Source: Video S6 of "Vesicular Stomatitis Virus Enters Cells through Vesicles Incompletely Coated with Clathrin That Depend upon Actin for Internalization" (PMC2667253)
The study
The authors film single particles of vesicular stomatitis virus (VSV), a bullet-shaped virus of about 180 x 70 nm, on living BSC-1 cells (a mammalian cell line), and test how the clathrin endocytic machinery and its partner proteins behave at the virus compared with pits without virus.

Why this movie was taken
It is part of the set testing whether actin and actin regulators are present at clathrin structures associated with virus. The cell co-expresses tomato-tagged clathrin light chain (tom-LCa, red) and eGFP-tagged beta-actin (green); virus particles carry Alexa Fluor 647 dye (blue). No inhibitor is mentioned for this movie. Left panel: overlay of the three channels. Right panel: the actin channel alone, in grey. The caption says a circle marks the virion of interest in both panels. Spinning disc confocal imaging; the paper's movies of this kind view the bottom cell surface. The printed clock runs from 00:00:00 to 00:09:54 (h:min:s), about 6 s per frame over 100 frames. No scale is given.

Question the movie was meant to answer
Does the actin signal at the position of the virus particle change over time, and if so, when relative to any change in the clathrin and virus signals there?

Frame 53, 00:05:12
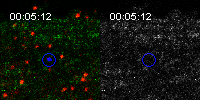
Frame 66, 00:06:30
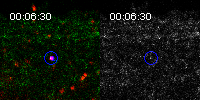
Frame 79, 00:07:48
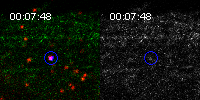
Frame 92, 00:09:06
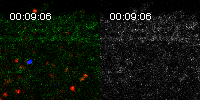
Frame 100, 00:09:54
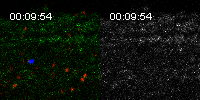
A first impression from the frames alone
The released virus settles almost exactly where another clathrin coat had just disappeared. Seen in the frames: a separate clathrin spot lies left of the virus at about 438-492 s (frames 74-83) and is no longer evident at 504 s. By 522 s the virus dye rests within about half a spot width of that place and stays there to the end, with small clathrin spots still appearing beside it. Clathrin also came and went close to this place earlier, roughly 168-318 s. The notes describe the stop but not this coincidence. Inference: the spot may have been a clathrin-bearing early endosome, or a pit whose vesicle fed one, so the virus could have docked with it. Alternatively, cortical structure may make this place both a favoured pit site and a trap for vesicles. Chance is quite possible, because coats are common and reuse nearby sites.

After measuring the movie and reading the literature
Released virus stops at a recent clathrin site
In 1 of the 2 clearly followable cases, a virus that had lost its clathrin coat stopped within about 2 pixels of where a separate clathrin coat had vanished some 24 seconds before; with one event chosen after viewing and no repeat, coincidence cannot be told from cause.

First, what is missing. Docking at an endosome needs an endosome label; calling the spot a pit needs AP-2; a rule needs many stops. None is available here. The single clear stop elsewhere, in S5, came out against a rule: its nearest recently lost coat was 18.3 px away (P=0.57). The count is therefore 1 of 2 clear stops.

What is seen: the virus leaves its capture site after frame 83 and rests from frame 87 at (30.2,61.2), about 21 px away. A separate clathrin spot, trackable from frame 62 and bright from 73, sat at about (28.5,60.3) and was lost at frame 84. The places are 2.1 px apart, 1.3 px after correcting colour offset; spots are 5-6 px wide. There is no sign of a splice. The observation stands.

How unusual is it? Uniform stopping points match this well in about 1-3% of trials, and 2-8% with a three-minute window. I first expected reuse of coat sites to explain this. Coats did recur 3-6 px from the rest point in frames 25-54, and coat sites have a later coat within 3 px in 40% of 116 cases against 21% for uniform points. But drawing stops from earlier coat sites still gives about 1-3.5% at 1.3-2.1 px. At the same place over time, a coat had been lost within 3 px in the last minute in 30% of frames, but within 2.1 px only just after this loss. So reuse makes an approximate match ordinary, not the fine one. The remaining weight against meaning is that one match was chosen after viewing, with flexible criteria. That is judgement.

Docking is possible. The resting virus has red signal of 18.7 against 2.1 on the free virus, and actin of 15.8 against 5.0. Yet the red is below the random-site 95th percentile of 23.3, and actin only just exceeds its own, 14.8. The site's rank for coat number drops from the 92nd to the 83rd percentile if only late coats count. In S5 clathrin reappears on the released virus, which could be an endosomal coat or a neighbouring pit.

The source paper reports movement after uncoating, not stopping sites, in the passages read. Fig 5A, this event, plots only the virus position. Clathrin hot spots are published, and virus delivery to Rab5 endosomes is expected. What is new is one coincidence. Verdict: coincidence about 60%, docking about 20%, shared cortex about 15%, artefact about 5%; cause untested.

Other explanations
(a) The spot was clathrin on a peripheral early endosome, or a pit feeding one, and the virus docked there: about 20%. For: density-matched P of 1-3.5%; rest of 13-14 frames with sub-pixel scatter; faint red at the resting virus that the free virus lacks; a long dim phase before brightening. S5 clathrin reappears on the released virus (red 26 to 146, frames 93-105), equally compatible with a new pit alongside. Against: residual red is below the 95th percentile of random sites; near-stationary spots are usually read as pits and mobile ones as endosomes; S5 stop not near a recently lost coat.
(b) Cortex that favours both pits and vesicle stopping: about 15%. For: coats recur nearby; 92nd percentile for coat number over the whole movie, 5 against a median of 2; actin just above the random 95th percentile. Against: counting only coats ending after frame 60 the rank falls to the 83rd percentile (1 coat); actin is below the 99th percentile; coat density does not raise the chance much.
(c) Artefact of drift, misregistration, wrong particle or splice: about 5%. Against it: checks.

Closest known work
Nearest: PMC2731173 (opened in passages). Coated pits form consecutively at hot spots on adherent surfaces; mobile clathrin spots are assigned to endosomes. Same: recurring coats at one place. New here: only that one uncoated virus came to rest at such a place.
PMC3062526 (opened in passages): scission events cluster at hot spots and one structure can host several. Differs: no landing of cargo analysed.
PMC2592694 (opened in passages): dengue virus in BS-C-1 cells goes from clathrin to Rab5 endosomes, also present in the periphery. Same: expected route. Differs: no comparison of stops with recently lost coats in the passages read.
PMC2904772 (abstract only): VSV uncoating is early and Rab5-dependent.
Other searches: nothing matching among the titles and openings returned.

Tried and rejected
Registration error: correcting it shortens the distance. Dye bleed into red: free virus reads 2.1. Splice: rejected. Coat density as a full explanation: came out against my first reading, since density-matched chance is still about 1-3.5% at 1.3-2.1 px. Actin landmark: old site already at 20.5 in the coat's bright phase and only slightly raised later. Synchronous uncoating with neighbours: two tracks ended per frame in frames 81-83, too few to interpret. Pooled test: only one other clear stop.

